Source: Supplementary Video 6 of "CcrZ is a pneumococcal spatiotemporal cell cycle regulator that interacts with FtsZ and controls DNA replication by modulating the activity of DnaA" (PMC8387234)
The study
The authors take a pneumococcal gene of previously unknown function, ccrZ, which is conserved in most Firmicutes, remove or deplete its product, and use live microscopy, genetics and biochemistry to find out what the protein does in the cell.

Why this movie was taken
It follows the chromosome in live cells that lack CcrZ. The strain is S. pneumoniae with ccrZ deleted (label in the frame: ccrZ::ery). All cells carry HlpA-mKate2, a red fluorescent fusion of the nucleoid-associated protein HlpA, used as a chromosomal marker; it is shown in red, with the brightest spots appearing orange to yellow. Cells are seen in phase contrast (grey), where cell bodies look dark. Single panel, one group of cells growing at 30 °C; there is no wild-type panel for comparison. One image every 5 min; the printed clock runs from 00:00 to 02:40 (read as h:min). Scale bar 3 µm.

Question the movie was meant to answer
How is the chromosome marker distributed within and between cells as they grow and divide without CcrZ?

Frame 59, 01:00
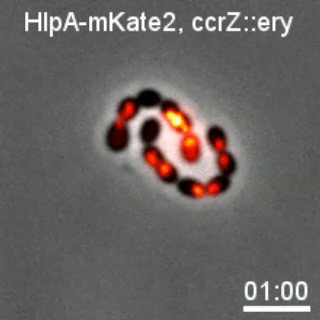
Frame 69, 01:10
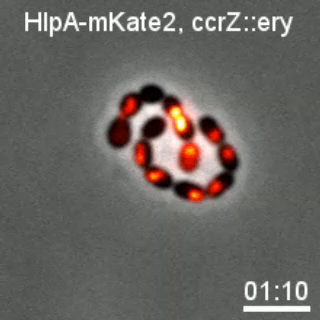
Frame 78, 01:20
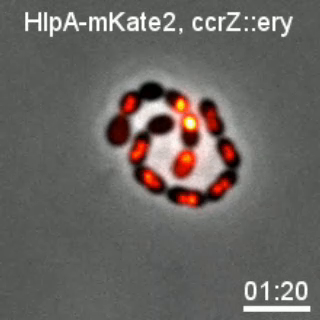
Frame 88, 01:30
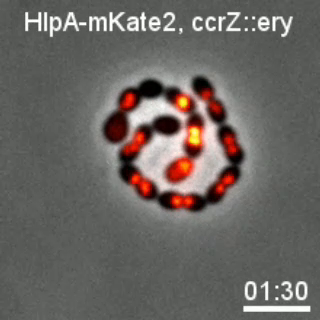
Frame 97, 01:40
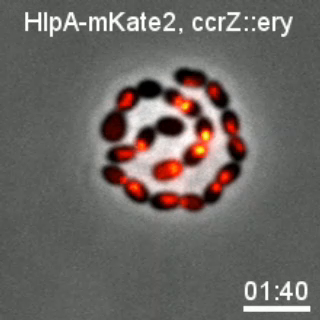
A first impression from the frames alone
Chromosome loss comes in a burst within two families, after a round of success and before another. Seen: three mothers partition HlpA into both daughters by 01:10. At 01:40-01:50 four of those six daughters divide with one product turning hazy. These four are two complete sister pairs, and both members of the third pair are spared. All four survivors then divide or constrict with HlpA on both sides by 02:10-02:15. Inference: failure may not be a fixed chance per division. Sisters may inherit the same replication delay, and division on an unlinked timer may overtake replication in one cycle and fall behind it in the next, once a survivor holds the remaining DNA. The notes list the events but not this family and generation structure. One colony is too few to exclude chance.

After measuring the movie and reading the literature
Chromosome loss clusters in two families, probably chance
In one small colony of pneumococci lacking CcrZ, four of six related cells cut off part of their chromosome at the same division and these four are two sister pairs, but over the 24 divisions that could be scored sisters did not share the same fate more often than chance, and one line failed twice in a row.

What could not be tested comes first: this is one colony, with no replication marker and no wild-type lineage, so the proposed cause cannot be tested. The lineage rule was tested and not supported.

Without CcrZ, pneumococci often close a division septum over an incompletely separated chromosome. The first reader noticed that, in one segment, such failures struck two complete sister pairs in one generation, between two clean ones. I retraced the cells by hand.

The events are real. Mothers A, B and C each give two HlpA-bearing daughters by 01:10. At 01:40-01:50, 4 of the 6 daughters (both A, both B) divide with one product turning hazy; both C daughters are spared. Three hazy products are clear (red CV 0.20-0.31, against 0.58-0.83 for their sisters); A1a is intermediate. None is seen to divide again. Beforehand HlpA spans midcell, and a spot is pinched at the septum before the smaller share turns hazy. Cutting is what this looks like; DNA degradation is inferred. All 4 survivors divide or constrict with HlpA on both sides by 02:15.

The pattern does not hold as a rule. In spared family C, C1a and C2a each lose a daughter by 02:25 and 02:35 while their sisters do not. In the upper segment E1 fails at 02:05 although its sister E2 divided well, and survivor E1b next gives a nearly empty cell: a counterexample to strict alternation. Over 24 divisions with nine failures, sisters agree in 4 of 7 pairs (3.57 expected, p = 0.52), and mother and daughter differ in 12 of 21 links (10.3 expected, p = 0.28).

Some numbers lean the other way. The striking block has a shuffled probability of 1.7%, but was chosen after being seen. In the freed segment 0 of 5 divisions after a failure fail, against 6 of 12 after a success (p = 0.10), and consecutive failures are scarce (p = 0.07); in the whole tree that becomes p = 0.16, or 0.07 if doubtful C2b counts as failed. Power is about 56% even for strong sister copying. Inheritance or partial alternation is therefore unproven, not disproved. HlpA signal before division is not lower in the failing families.

The paper already reports anucleate and guillotined cells from this movie and attributes them to absent or late initiation. I found no lineage analysis there or elsewhere. The other movies opened cannot test it.

Judgement: accurate observation; the family and generation rule is most likely chance in a small tree.

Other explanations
1. Sisters inherit a shared replication delay or phase. For: 2 failing pairs concordant, dividing together; plausible, as sisters are born together. Against: 3 discordant pairs; no whole-tree excess; HlpA signal before the failing division is not lower in A and B (35-51 k) than in C (32-35 k), though this is displayed HlpA with halo, not DNA. About 0.15.

2. Alternation: division overtakes replication in one cycle and falls behind in the next. For: 0 of 5 next divisions fail after a failure in the freed segment (p = 0.07-0.10). Against: E1 to E1b fail in succession, so 1 of 6 overall; alternation p = 0.28; survivors divide after about 20-35 min, with no obvious extra time for catch-up (by eye). About 0.08.

3. Imaging artefact or neighbour glow making cells look hazy. Against: neighbours in the same frame keep compact nucleoids and hazy cells stop dividing. Possible in part for A1a. About 0.03.

4. Colony-wide event at 01:40. Against: C family and E2 divide normally about then; failures also occur near 00:20, 02:05, 02:20 and 02:30. About 0.02.

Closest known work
PMC8387234 (source, opened): same movie, same individual events and mechanism. Left as new: only the lineage bookkeeping, which gives no significant rule.

PMC8555983 (opened in part): in E. coli, replication and a replication-independent interdivision process jointly set division, the slower one limiting. Same idea of two partly separate clocks; differs in organism and in that division waits for both, with no chromosome cutting or sister-failure test in the passages read.

PMC12014288 (opened in part): pneumococcal HU depletion or blocked replication gives anucleate cells, by population counts; no lineages in the passages read.

PMC9135335 and PMC12369353 (opened by keyword): CcrZ in B. subtilis; no lineage or sister analysis found.

PMC6890467 (abstract only): replication-division correlations in E. coli.

Searches for pedigrees of anucleate-cell formation found no direct test.

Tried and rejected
Automatic segmentation merged cells and filled colony gaps; replaced by hand-placed seeds. Lower HlpA before failing divisions: not found. Loss biased to the newer pole: by eye about 5 of 8, no clear bias. Within-generation shuffling in the freed segment: sister p = 0.43, alternation p = 0.40. Re-scoring: A1 not failed gives sister p = 0.84, alternation 0.55; C2b failed gives sister p = 0.22, alternation 0.21, failure-failure 0.07. The early guillotined cell at the chain's left end (mother unseen, sister never divides) was left out of the 24 divisions. Fourth-round divisions near the end of the movie were too incomplete to score, apart from E1b.

